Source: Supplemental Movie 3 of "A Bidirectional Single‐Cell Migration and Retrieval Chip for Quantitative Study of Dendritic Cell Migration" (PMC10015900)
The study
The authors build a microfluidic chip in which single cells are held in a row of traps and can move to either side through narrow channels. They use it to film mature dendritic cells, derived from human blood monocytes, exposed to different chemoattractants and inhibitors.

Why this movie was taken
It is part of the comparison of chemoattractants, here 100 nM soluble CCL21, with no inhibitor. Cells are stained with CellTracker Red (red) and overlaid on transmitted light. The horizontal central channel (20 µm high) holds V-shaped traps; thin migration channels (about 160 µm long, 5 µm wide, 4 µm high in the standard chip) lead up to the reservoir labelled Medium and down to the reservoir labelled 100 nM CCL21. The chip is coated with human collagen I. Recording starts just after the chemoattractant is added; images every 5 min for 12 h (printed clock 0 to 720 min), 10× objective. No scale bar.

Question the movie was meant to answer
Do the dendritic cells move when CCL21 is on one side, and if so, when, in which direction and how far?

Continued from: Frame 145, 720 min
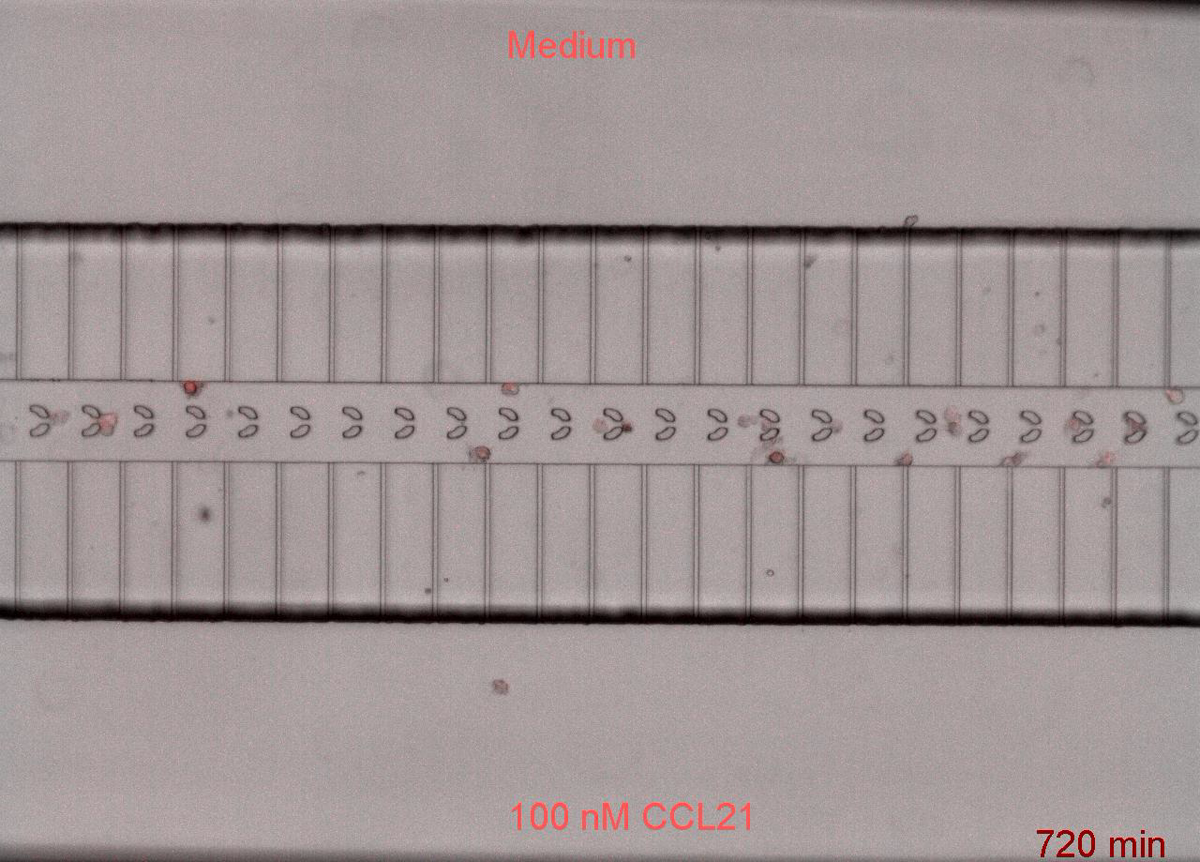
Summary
Mature dendritic cells sense CCL21 through CCR7, which through Gi signalling can polarise actin at the front, while myosin II contraction can help bring the rear and nucleus through tight gaps. None of these molecules is labelled here. About twenty mostly round cells start at or near the traps. Early shifts look largely like residual flow, but by 25 min cells crawl in opposing directions. They then search the central channel for hours, mostly at about 4–5 µm/min and once near 10, following walls, reversing and repeatedly passing open entrances.

Three cells cross about 160 µm to CCL21, emerging by 170, 240 and 450 min. All three passages are filmed. In each, a thin process appears to go far down the channel while the body still waits outside. Other cells push processes 40–100 µm into CCL21 channels and later withdraw or lose them. No body enters a medium channel, and only one process goes far in there, to about 35 µm. Extending a front is therefore common, but bringing in the body is rare, probably because of the nucleus, and most cells are still uncommitted at 720 min.

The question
The movie answers this partly. The cells clearly move, with active crawling by 25 min and continuing at 12 h. Every completed crossing goes to CCL21, between about 155 and 450 min, over the full channel length; the second cell then crawls at least 250 µm farther. The 200 min frame shows the first crossed cell, and the 465 min frame shows three cells in that reservoir with none in medium.

Direction is suggestive. Three crossings to CCL21 would occur by chance one time in eight, and motion in the central channel shows no lasting bias. Entries deeper than 30 µm, by bodies or processes, are stronger evidence: at least nine on the CCL21 side against one on the medium side, though one cell may probe more than once. In companion movies, where the attractant is on the opposite side of the image, up to about 11 cells at once stand in the CCL19 reservoir and 7 in the CXCL12 reservoir with none in medium, while C5a has one cell on each side. Crossing thus follows the chemokine rather than the chip's geometry, and CCL21 draws fewer cells here. In a collagen assay, human dendritic cells steered equally well to 100 nM CCL19 or CCL21 but less well to CCL21 at 10 nM (PMC5145889), so a weak local gradient is one possible reason. Without a medium-only control or CCR7 block, chemotaxis is not fully separated from stimulated motility.

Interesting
1. Front entry, body entry and passage are separate steps. A process can span most of the channel while the body waits, and one thread about 80 µm long was pulled back as its cell returned to a trap (430–445 min). Passage then takes from 10–15 min to about 50 min. The nucleus may set commitment, yet mouse mature dendritic cells pass 4 µm gaps readily, needing myosin II only below 3 µm (PMC6474329). I am confident of the sequence, less so of the cause. Label nuclei, image every 30 s, vary channel width and inhibit myosin II.

2. Cells loaded mostly singly gather into small groups (200 min) that later split and reform. They could adhere to one another or attract neighbours, or merely meet by chance in a confined channel. Grouping is clear; its cause is not. Compare contact durations with simulated random walkers, and block adhesion molecules.

3. No crossed cell is seen to return. One wanders, pauses and leaves the view, one lingers, and one probably lifts off after 510 min. Uniform CCL21 may sustain crawling without steering; CCR7 desensitisation is possible but less attractive, since CCL21 internalises CCR7 only weakly in other work (PMC5145889). Confidence is low with three cells. Image a wider area, track CCR7 and reverse the gradient after crossing.

